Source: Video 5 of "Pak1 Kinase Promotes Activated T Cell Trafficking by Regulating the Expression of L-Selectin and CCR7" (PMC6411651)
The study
The authors delete Pak1 in mouse T cells, activate CD4+ T cells in culture ("blasts"), transfer them into normal C57BL/6 mice, and test whether Pak1 affects their trafficking to lymph nodes.

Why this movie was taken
To compare both genotypes in the same living tissue, the inguinal lymph node of an anaesthetised recipient, by two-photon intravital microscopy after intravenous transfer. The opening card labels wild-type T cells green, Pak1-deficient (Pak1(T)-/-) T cells red, and high endothelial venules (HEV) cyan. According to the methods, cells carry cytoplasmic dyes (CMFDA green, CMTPX red) and HEVs are stained with anti-PNAd antibody. Single panel; clock in min:s, reading 19:54 in the last frame; printed scale bar 40 µm. Unsure: the supplement's entry for Video S5 describes an inhibitor (TMI-1) comparison that does not match this card; the card fits the untreated comparison of Video S7, or S1 or S4. The time after transfer is therefore uncertain.

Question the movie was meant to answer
How do wild-type and Pak1-deficient T cell blasts compare in number, position and movement in the lymph node?

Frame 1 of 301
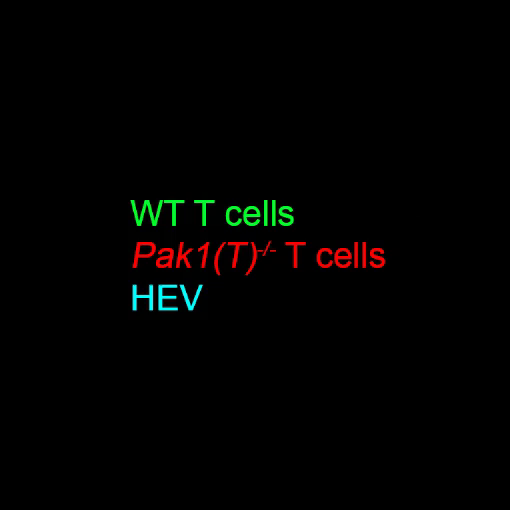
Activated CD4+ T cells in the blood enter a lymph node mainly through high endothelial venules, whose plump endothelial cells display PNAd. From other work, L-selectin on the T cell binds PNAd and lets the cell roll, CCL21 signalling through CCR7 activates the integrin LFA-1, and the arrested cell then crawls and squeezes through the wall. Inside, T cells crawl by actin-driven amoeboid movement along the stromal network, typically at around 10 µm/min for naive cells, before leaving through lymphatics. Blasts often home less efficiently, partly because activation makes them shed L-selectin. Pak1, a kinase activated by Rac and Cdc42, could act on adhesion, cytoskeletal motility or homing-receptor levels, so its loss might alter entry, position or speed.

Wild-type and Pak1-deficient blasts share one recipient's inguinal node here, so both meet the same vessels and chemokines, and differences should mostly reflect the T cells themselves, provided input numbers matched and the two tracking dyes behave alike. PNAd staining will show whether cells sit near their entry sites.

The tissue's state cannot be judged yet: this opening frame only names the two T cell populations and the HEVs, with no cell or vessel in view.

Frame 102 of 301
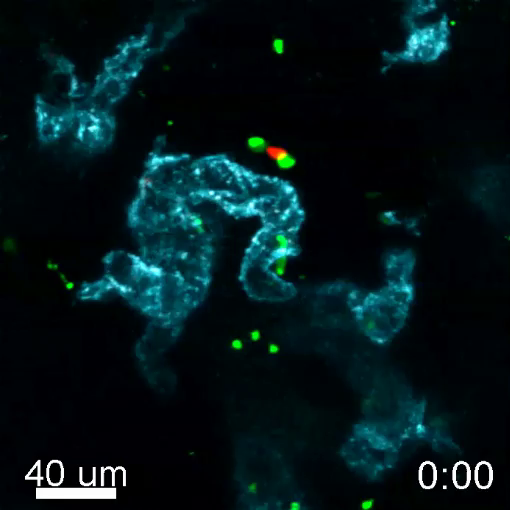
At the start of the recording, wild-type signals far outnumber Pak1-deficient ones around these HEVs. About eighteen wild-type signals are visible, but only about seven are 6 µm or more across, as a whole blast should be; against them stands one clear Pak1-deficient cell, plus a faint possible second at a vessel wall. That imbalance would fit poorer homing without Pak1, through weaker adhesion or lower homing-receptor levels, but unequal input, survival, retention or dye brightness could also produce it in one small field.

PNAd outlines broad, branching venules, about 30–40 µm across at their widest. One wild-type signal stretches about 20 µm along a curved HEV wall and is crossed by PNAd staining, so part of the cell lies within the vessel outline and part beyond it, as if it were squeezing through the endothelium; two overlapping cells could look the same. The Pak1-deficient cell lies just outside the same vessel between two wild-type cells, probably already in the parenchyma, so at least this mutant seems able to exit. Its overlap with a neighbour may only be stacking in depth. The smallest wild-type spots, about 4 µm or less, may be fragments or partly imaged cells. Movement cannot yet be judged, because the clock reads 0:00.

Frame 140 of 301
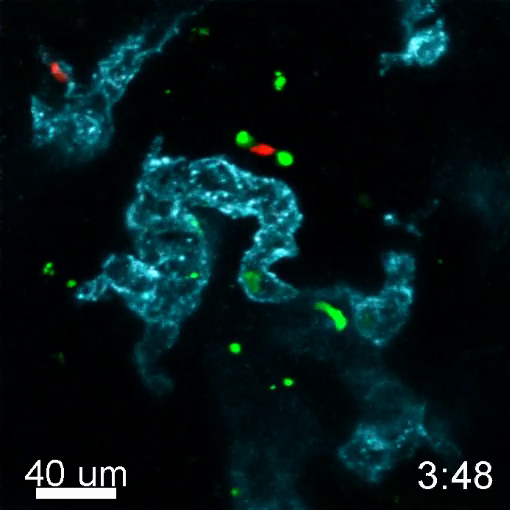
A wild-type T cell probably crawls along the inside of the curved HEV. The signal stretched across its wall draws in its outer half by about 0:36, the opposite of an exit, and then lies wholly within the PNAd outline. It dims, and a broad dim wild-type signal reaches the venule's end by 2:48 and brightens by 3:48. If this is one cell, it covered about 18 µm at 5–6 µm/min, a crawling pace, though dimming means its track is not continuous.

Both genotypes hold a mix of nearly stationary and motile cells, so at least one Pak1-deficient blast can still crawl. A second mutant cell, in view by 1:18, covers about 33 µm by 3:48 (roughly 13 µm/min), and slows as it reaches an HEV branch, perhaps through adhesion, though movement in depth could mimic slowing. The first mutant drifts about 7 µm, elongating between two equally sluggish wild-type neighbours, perhaps held by local contacts rather than by Pak1 loss.

One small wild-type signal stays put, while another travels about 43 µm onto the large HEV's outline, sometimes splitting into specks; it may be a partly imaged crawling cell or debris carried by a phagocyte. A large wild-type cell appears between two HEVs by 3:12, probably from another depth, then lengthens to about 17 µm. Wild-type signals still outnumber mutants.

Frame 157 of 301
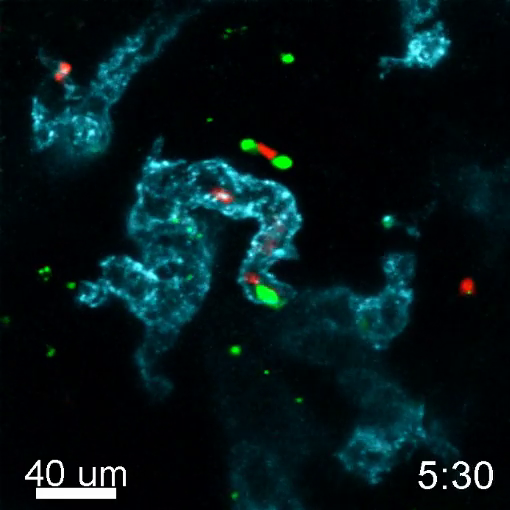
Blood-borne traffic probably now delivers T cells of both genotypes along this HEV. The large wild-type cell moves from between the two PNAd-positive segments into the end of the curved venule, covering about 18 µm from 4:24 to 4:54 (roughly 36 µm/min), faster than usual crawling, then slows and broadens there, so it was probably inside a weakly stained connecting vessel all along.

The fainter wild-type cell at that end flattens against the wall, and from 4:18 to 4:54 a lobe of it shows just outside the PNAd line. By 5:06 neither part is separately visible. This is the best candidate for transmigration so far, but the inner part merges with the arriving cell and the lobe may have been pulled back, so exit is unproven.

Mutant signals then appear suddenly: two along the connecting segment at 5:12, one at 5:18, and three overlying the curved HEV at 5:30. If some are the same cells, they moved 60 µm or more in 18 s, too fast for crawling but compatible with rolling or flow; a fast cell caught at several depths could inflate the count. Another mutant enters away from bright PNAd staining at 5:00, and the one flanked by wild-type cells barely moves. Pak1-deficient blasts thus reach HEVs; firm adhesion remains untested.

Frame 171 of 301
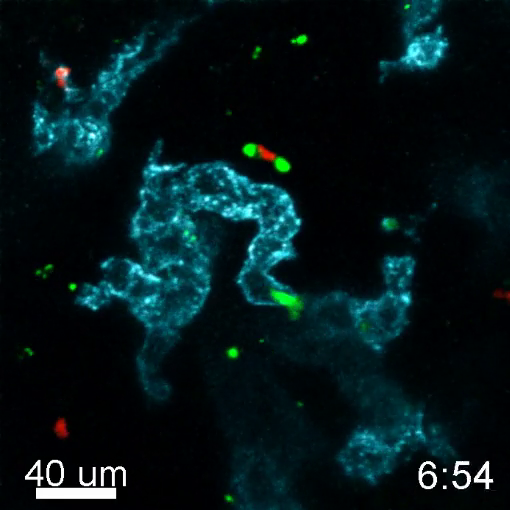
The Pak1-deficient cells in the curved HEV do not arrest there: all the signals seen at 5:30 are gone by 5:36, far too quickly for crawling, so they were probably carried on by flow or weak rolling. The wild-type cell beside them holds on. It lengthens to nearly 20 µm and creeps about 10 µm back toward the connecting vessel (roughly 7 µm/min), suggesting integrin-supported intraluminal crawling. It could instead have crossed the endothelium already: in other work T cells crawl at about 5 µm/min in the narrow perivascular channel between endothelium and reticular cells (PMC9715433), which this staining cannot separate from the lumen. One such contrast cannot establish an adhesion defect, especially as another mutant stays nearly fixed at a PNAd-positive side branch.

Away from the HEVs, mutant motility looks intact. One rounded mutant stretches to about 20 µm and crawls out of view, and another, newly in view from 5:42, travels about 15 µm, both at roughly 12–13 µm/min. A nearby wild-type cell manages about 8 µm/min, while the three-cell cluster barely moves.

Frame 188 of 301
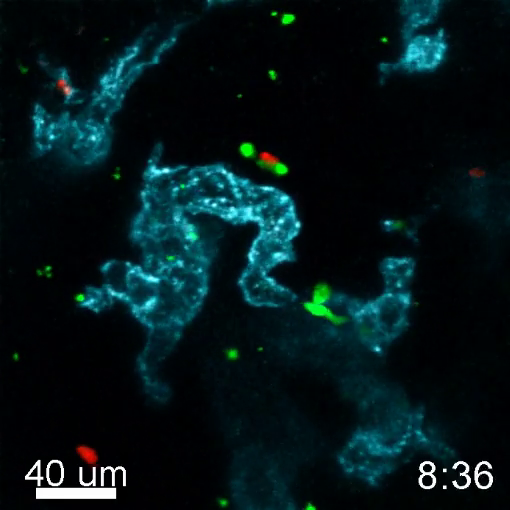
The large wild-type blast keeps crawling instead of leaving with the blood. It moves about 17 µm out of the curved HEV's end and along the weakly stained connecting segment, roughly 10 µm/min, which fits integrin-supported, actin-driven crawling along endothelium, in the lumen or just beneath it. A dim wild-type lobe shows on one flank of it until about 7:24 and then on the opposite flank, and from about 7:42 the whole looks branched, with a narrow extension toward the neighbouring HEV. The cell may be probing several directions or pushing part of its body into the wall, but the lobe could equally be a second cell passing beneath it, so exit remains unproven.

Pak1-deficient blasts outside the bright HEVs also keep a normal-looking pace. One stays elongated and covers about 18 µm (roughly 11 µm/min), and another, which appears abruptly beside a dim PNAd-stained vessel at 7:54, moves about 9 µm in 42 s, along that vessel's edge. The mutant at the side branch creeps about 5 µm, still overlapping PNAd staining. In the cluster, the middle mutant separates from one wild-type neighbour and overlaps the other more, so that contact was not permanent.

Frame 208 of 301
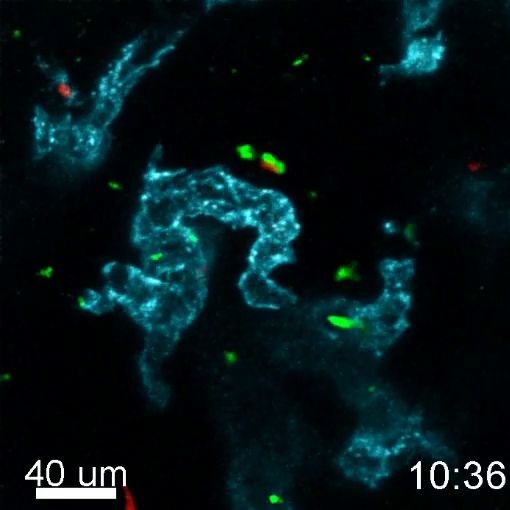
The branched wild-type "cell" resolves into two, so the dim lobe I took as possible probing was a second cell. They part by 9:18 and head different ways. The dimmer one moves about 15 µm from the connecting segment into PNAd-negative tissue (roughly 8 µm/min), changing shape as it crawls and later shrinking and dimming, probably by moving out of the imaged depth. It may have just left the vessel, but the wall is too faintly stained there to exclude a parenchymal cell passing at another depth. The brighter cell creeps about 13 µm to the neighbouring HEV and shortens its narrow extension, still consistent with crawling along endothelium.

One Pak1-deficient blast covers about 31 µm toward the field's edge (roughly 15 µm/min), the fastest sustained interstitial crawling so far, so Pak1 is not essential for it. The mutants beside the side branch and at the far side hardly move. In the cluster, the middle mutant slides to its wild-type neighbour's outer end, then back, suggesting active cells confined locally.

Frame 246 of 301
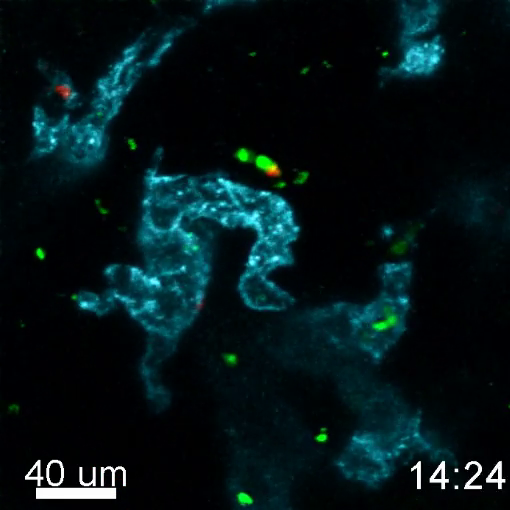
At least one Pak1-deficient blast can evidently stay at the HEV wall, which weakens the idea that mutants only pass through on flow. A faint mutant signal waits at the inner edge of the large curved HEV until about 12:30, then flattens along the PNAd-lined wall and travels about 11 µm in 48 s (roughly 14 µm/min) before slowing. That pace fits adhesion-supported crawling, though its position does not show which side of the endothelium it is on.

The dimmer wild-type cell that parted from the connecting segment keeps going through PNAd-negative tissue. It covers about 29 µm (roughly 9 µm/min) to beyond the end of the neighbouring HEV, changing shape, and there meets a dim wild-type signal that had been sitting still. If it did leave the vessel earlier, it crawls on at an ordinary interstitial pace. The bright wild-type cell creeps over the neighbouring HEV, about 22 µm in all with the largest advance after 13:48, and bends within the PNAd outline without visibly exiting. A small wild-type cell beyond the vessels covers about 39 µm (roughly 10 µm/min).

In the cluster, the mutant and its wild-type neighbour swap places by 13:06, so confinement there affects both genotypes. Two other mutants leave view and the side-branch mutant barely moves, leaving three mutant signals, too few for a population comparison.

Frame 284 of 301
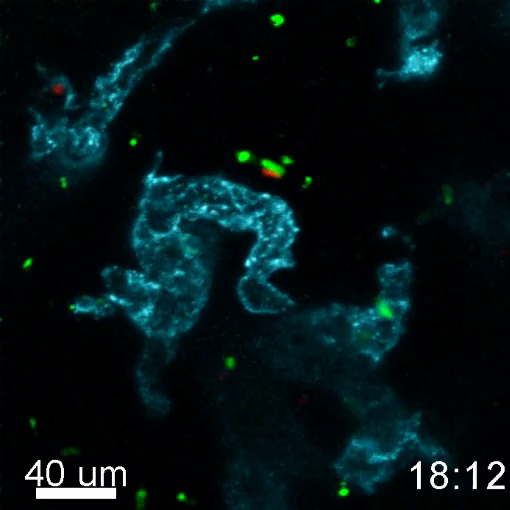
Contact between the clustered mutant and its wild-type neighbour looks dynamic rather than locked. The Pak1-deficient blast crosses to the inner side of its partner by about 15:12, returns to the outer end by 16:54 and lies alongside it by 18:12, while the third cell barely moves. Both partners keep remodelling their shape and position within about 20 µm, so a shared local cue or tissue pocket probably confines them.

The faint mutant at the curved HEV wall is no longer detectable by 14:36. It may have detached, crossed the endothelium or changed depth, so its adhesion was not shown to be lasting. The wild-type cell over the neighbouring HEV rounds up, advances about 7 µm, then stalls, still without visible exit.

Wild-type cells elsewhere keep crawling: one of the two dim cells that met beyond that HEV travels about 35 µm away from it (9 µm/min), and another cell about 30 µm. Which of the two dim cells this is cannot be told, because they overlap. Only two mutants remain clear, the one at the side branch now rounded and nearly stationary, so sampling still limits any comparison.

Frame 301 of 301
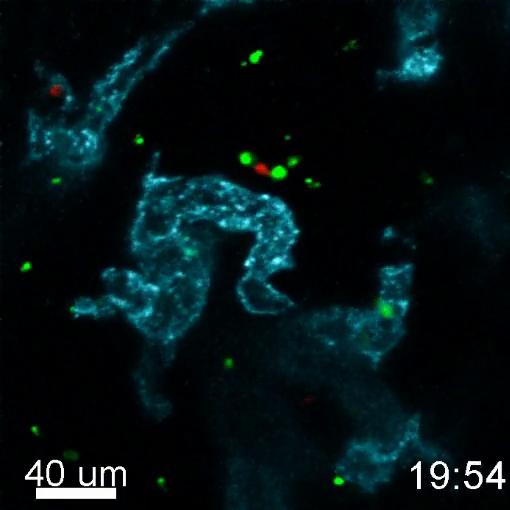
The clustered Pak1-deficient blast and its wild-type partner are still moving against each other at the end. From about 18:24 to 19:00 the mutant slides about 5 µm from alongside its partner into the gap between the two wild-type cells and then stays there, while the partner shortens from about 12 to 8 µm and rounds up. Rounding may mark a pause in crawling. Since both genotypes linger here, Pak1 loss is not needed to explain it.

A wild-type blast beyond the curved HEV covers about 21 µm (12 µm/min), slowing near 19:00 and then speeding up, the stop-and-go crawling typical of T cells. Two other wild-type cells average 7–8 µm/min. The wild-type cell over the neighbouring HEV stays put, with no visible exit, and the side-branch mutant shifts under 2 µm.

About sixteen wild-type signals remain against two clear mutants and one faint one. Only about four of the wild-type signals exceed 6 µm across, however, so the gap between whole cells is narrower. Pak1-deficient blasts can thus reach HEVs and crawl, but appear scarcer. Reduced homing could explain that, though one field without input numbers cannot prove it.

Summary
T cell blasts enter lymph nodes by rolling, arresting and crawling on PNAd-bearing HEVs, then crossing into tissue and crawling by actin-driven shape change. This movie shows parts of that route, but no unambiguous exit. At 0:00 wild-type signals outnumber Pak1-deficient ones around the HEVs. By 3:48 a mutant has crawled to an HEV side branch, where it stays to the end. A wild-type cell creeps within the curved HEV, and at 4:18–4:54 a lobe shows outside its wall. At 5:12–5:30 several mutant signals pass the connecting segment and curved HEV too fast for crawling, probably carried by flow or rolling, and are gone by 5:36. A large wild-type cell remains, crawls back along the weakly stained connecting segment (8:36), reaches the neighbouring HEV (14:24) and stalls there. A second wild-type cell parts from it by 9:18 and crawls off through PNAd-negative tissue at about 9 µm/min, perhaps having just left the vessel. A faint mutant moves along the large HEV's wall around 12:30–14:24 and is gone by 14:36. In the tissue, both genotypes crawl at roughly 7–15 µm/min, while one mutant and two wild-type cells stay clustered throughout, the mutant and one partner changing places. At 19:54 wild-type signals still predominate.

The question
The movie answers partly. Wild-type signals are more numerous, about eighteen to one at 0:00 and about sixteen to three at 19:54, although the gap narrows briefly near 5:30. Counting only wild-type signals of whole-cell size, 6 µm or more, gives about seven at 0:00 and four at 19:54, against one and two clear mutants, so the true excess is smaller. Companion recordings labelled the same way also end with more wild-type signals (about 8 to 3 and 43 to 21). This fits reduced homing without Pak1, but input ratio, survival and dye brightness are unknown. Position does not clearly differ: both genotypes occur at HEVs and outside them (3:48, 8:36, 14:24). Interstitial speeds overlap, with motile mutants at about 11–15 and wild-type cells mostly 7–12 µm/min, so crawling does not require Pak1. Too few mutants were followed to compare averages, adhesion or transmigration.

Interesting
1. The mixed cluster beside the curved HEV lasts all 20 minutes, with its mutant and one wild-type partner rearranging. A shared dendritic cell or local chemokine could hold them. I am confident about the persistence, but not the cause. Label dendritic cells and perivascular stroma, and block LFA-1 or CCR7 during imaging.

2. Mutant signals pass through the curved HEV within seconds, while a wild-type cell stays and crawls. Pak1 loss could weaken arrest, but confidence is low: one passage is involved, and another mutant may have crawled on an HEV wall. The crawling cells could also be in the perivascular channel, where T cells search for exits in other work (PMC9715433), rather than in the lumen. Fast imaging with a plasma tracer and a stromal label could score rolling, arrest and crawling for many cells, with the dyes swapped.

3. Several wild-type signals are tight groups of specks about 4 µm or smaller, some moving together (3:48, 8:36). They could be dying blasts inside mobile phagocytes, which would inflate wild-type counts, or partly imaged T cells. Confidence is moderate that they are not all whole cells. Macrophage reporters and a viability dye would test this.

